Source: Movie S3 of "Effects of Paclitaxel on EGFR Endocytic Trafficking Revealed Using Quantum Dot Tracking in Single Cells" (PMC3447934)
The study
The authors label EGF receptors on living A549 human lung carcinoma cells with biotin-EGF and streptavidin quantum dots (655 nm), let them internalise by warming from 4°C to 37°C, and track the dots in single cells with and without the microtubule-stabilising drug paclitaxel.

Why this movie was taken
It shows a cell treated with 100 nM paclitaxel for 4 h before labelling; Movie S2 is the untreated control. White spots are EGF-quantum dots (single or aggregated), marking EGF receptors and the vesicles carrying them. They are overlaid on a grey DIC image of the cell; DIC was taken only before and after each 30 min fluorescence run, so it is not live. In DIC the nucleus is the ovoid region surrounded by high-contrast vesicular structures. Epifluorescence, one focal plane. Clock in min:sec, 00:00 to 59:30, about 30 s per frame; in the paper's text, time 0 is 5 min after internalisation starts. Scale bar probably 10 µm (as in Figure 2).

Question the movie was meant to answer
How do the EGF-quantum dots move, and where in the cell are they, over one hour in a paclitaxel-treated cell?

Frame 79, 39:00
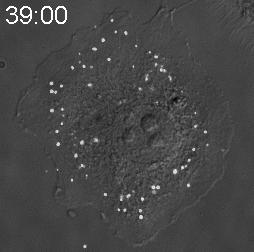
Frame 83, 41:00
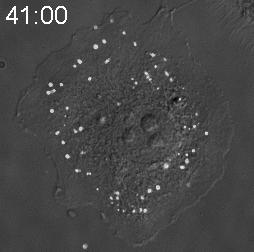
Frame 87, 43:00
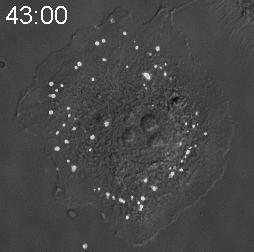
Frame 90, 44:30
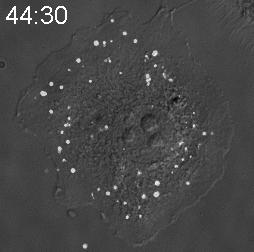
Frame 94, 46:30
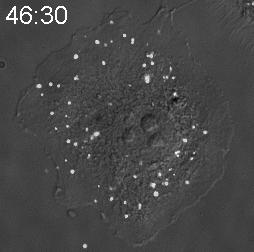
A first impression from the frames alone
A stationary gathering site is occupied for about 20 minutes while its carriers rearrange. Seen: one place holds signal in nearly every sampled frame from 39:00 to 59:30, within about 1-2 µm. It takes the form of scattered spots at 39:00-41:00, a bright clump at 43:00, a short file at 44:00-45:30, an elongated blob at 46:30 and 51:00-54:00, and a fainter spot at the end. The notes treat these as separate clumping and separation events. The constant location is the unexplained part. Inference: a local hub, perhaps where stabilised bundles end or cross, a small acentrosomal array, or a membrane contact site. It competes with the view that the upper flank is simply an unorganised ring.

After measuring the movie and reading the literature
Vesicles keep gathering at one fixed spot
In one paclitaxel-treated lung cancer cell, a small area stays occupied by a changing group of receptor-carrying vesicles for about 20 minutes, but it is one of about a dozen such areas and the one untreated cell shows similar, brighter clumps, so what holds the vesicles there is unknown.

Limits first. This is one site in one treated cell. No label in the movie shows what lies there, so the cause is untested, and the ring-wide test for a special place came out against it.

What is seen: around (148,78), several micrometres outside the upper nuclear edge, signal of about one vesicle or more is present within 1.9 µm in 42 of 42 frames from 39:00 to 59:30, after being empty in frames 1-30 and only sporadically occupied before frame 79. Its members rearrange: scattered puncta, a file, a clump, four separate spots, a bar, a blurred streak, then near-loss of sharp signal around frames 109-114 and recovery. Three or four puncta are resolved in frames 83 and 96, and no linked track stays longer than 18 frames, although linking at 30 s is unreliable. Drift and saturation are excluded.

Is the place special? Two tests disagree. When each track is rotated at random about the cell centre, this exact place never reaches its observed signal or occupancy in 300 runs, a stronger local excess than three other hot spots tested. But the place was picked because it looked occupied. Asking how bright the brightest place in a random ring would be, the null matches or beats the observed maximum in 61-70% of runs (similar). Twelve separate regions meet the one-vesicle criterion, and the ring as a whole holds more continuously occupied area than the null. The ring is patchy, and this is one of its strongest patches, not a lone hub.

The one untreated cell has rearranging clumps near its nucleus that are brighter relative to its own vesicles; one of three exceeds its local null under both rotations. Such clumps therefore do not require paclitaxel. Whether the treated and untreated clumps share a cause is unknown.

The paper supplies a likely identity. In fixed treated cells it reports 'two or more gathering sites' of LAMP-1 lysosomes collecting EGF-quantum dots. It marks no site in this live cell; all six figures were viewed, while supplementary figures were not available. A review describes stationary endosome clouds with member exchange, and EGF-quantum dots gather near the nucleus in untreated A549 cells.

The observation stands. The hub explanation is neither shown nor excluded. What is left as new is a live dwell time at one such gathering place. Deciding more needs the 1 s data, more cells and live LAMP-1 with tubulin.

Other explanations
1. A distinct local trap (bundle end or crossing, acentrosomal array, membrane contact): about 22%. For: the pointwise excess, clear onset, several carriers. Against: place chosen afterwards and the ring-wide maximum is ordinary (p 0.61-0.70); other sites are comparable; one control cell shows brighter clumps. The deciding test, live tubulin, gamma-tubulin, Golgi or LAMP-1 label, cannot be run.
2. A single slow carrier with others passing: about 8%. For: some bright member is nearly always present. Against: three to four separate puncta in frames 83 and 96, and almost nothing sharp in 109-111; longest linked residence 18 of 42. (99,44) looks like such a case: one track for all 42 frames.
3. Overlap in depth or focus change as sole cause: about 5%. Blurred streaks at 102-103 and 109-111 show it contributes to shape; it does not easily give 42 frames of signal.
4. Drift, saturation, DIC texture: rejected.

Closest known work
Nearest: PMC3447934 (source; opened). Same cells, drug and probe, and it reports lysosomal gathering sites that receive EGF-QD. Differs: fixed LAMP-1 images of other cells, no dwell time. What is left as new is only the live dwell: 42 of 42 frames at one site, with rearranging members, in one cell.
PMC9845747 (review; passages opened): a stationary endosome cloud bridged to the perinuclear ER by RNF26, with release to a dynamic periphery. Same: a fixed cloud exchanging members. Differs: perinuclear, no drug.
PMC5546484 (passages opened): EGF-QD endosomes gather near the nucleus in HeLa and A549 within 60-120 min; in HeLa they move in short runs among chaotic fluctuations. Differs: no paclitaxel, no site analysis in the passages read.
PMC5379943 (search abstract only): PLEKHM1-Arl8b clusters and fuses late endosomes/lysosomes; possible mechanism. PMC7873188 (search abstract only): vesicle pausing at microtubule ends in axons.

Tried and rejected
Stage drift (about 0.7 px from frame 79; about 2 µm over the whole movie, which smears full-length averages). Saturation. Single-carrier account. Spot presence alone as discriminator: it flags 18-30 places including debris and single still spots.
My first draft said chance overlap was enough to explain the site; the pointwise test went against that wording and I withdrew it.
The control is also mixed: (127,83) exceeds its pointwise null (p 0.023 and 0.003), (147,95) exceeds it only under full rotation (p 0.397 and 0.013), (104,95) in neither; its ring-wide maximum has p 0.18 and 0.03.
Not attempted: entry and exit directions, because steps are 30 s and the median linked track is 2 frames. The rotation null treats the ring as circular, ignores exclusion, and broken tracks are rotated separately, which weakens persistence in the null.

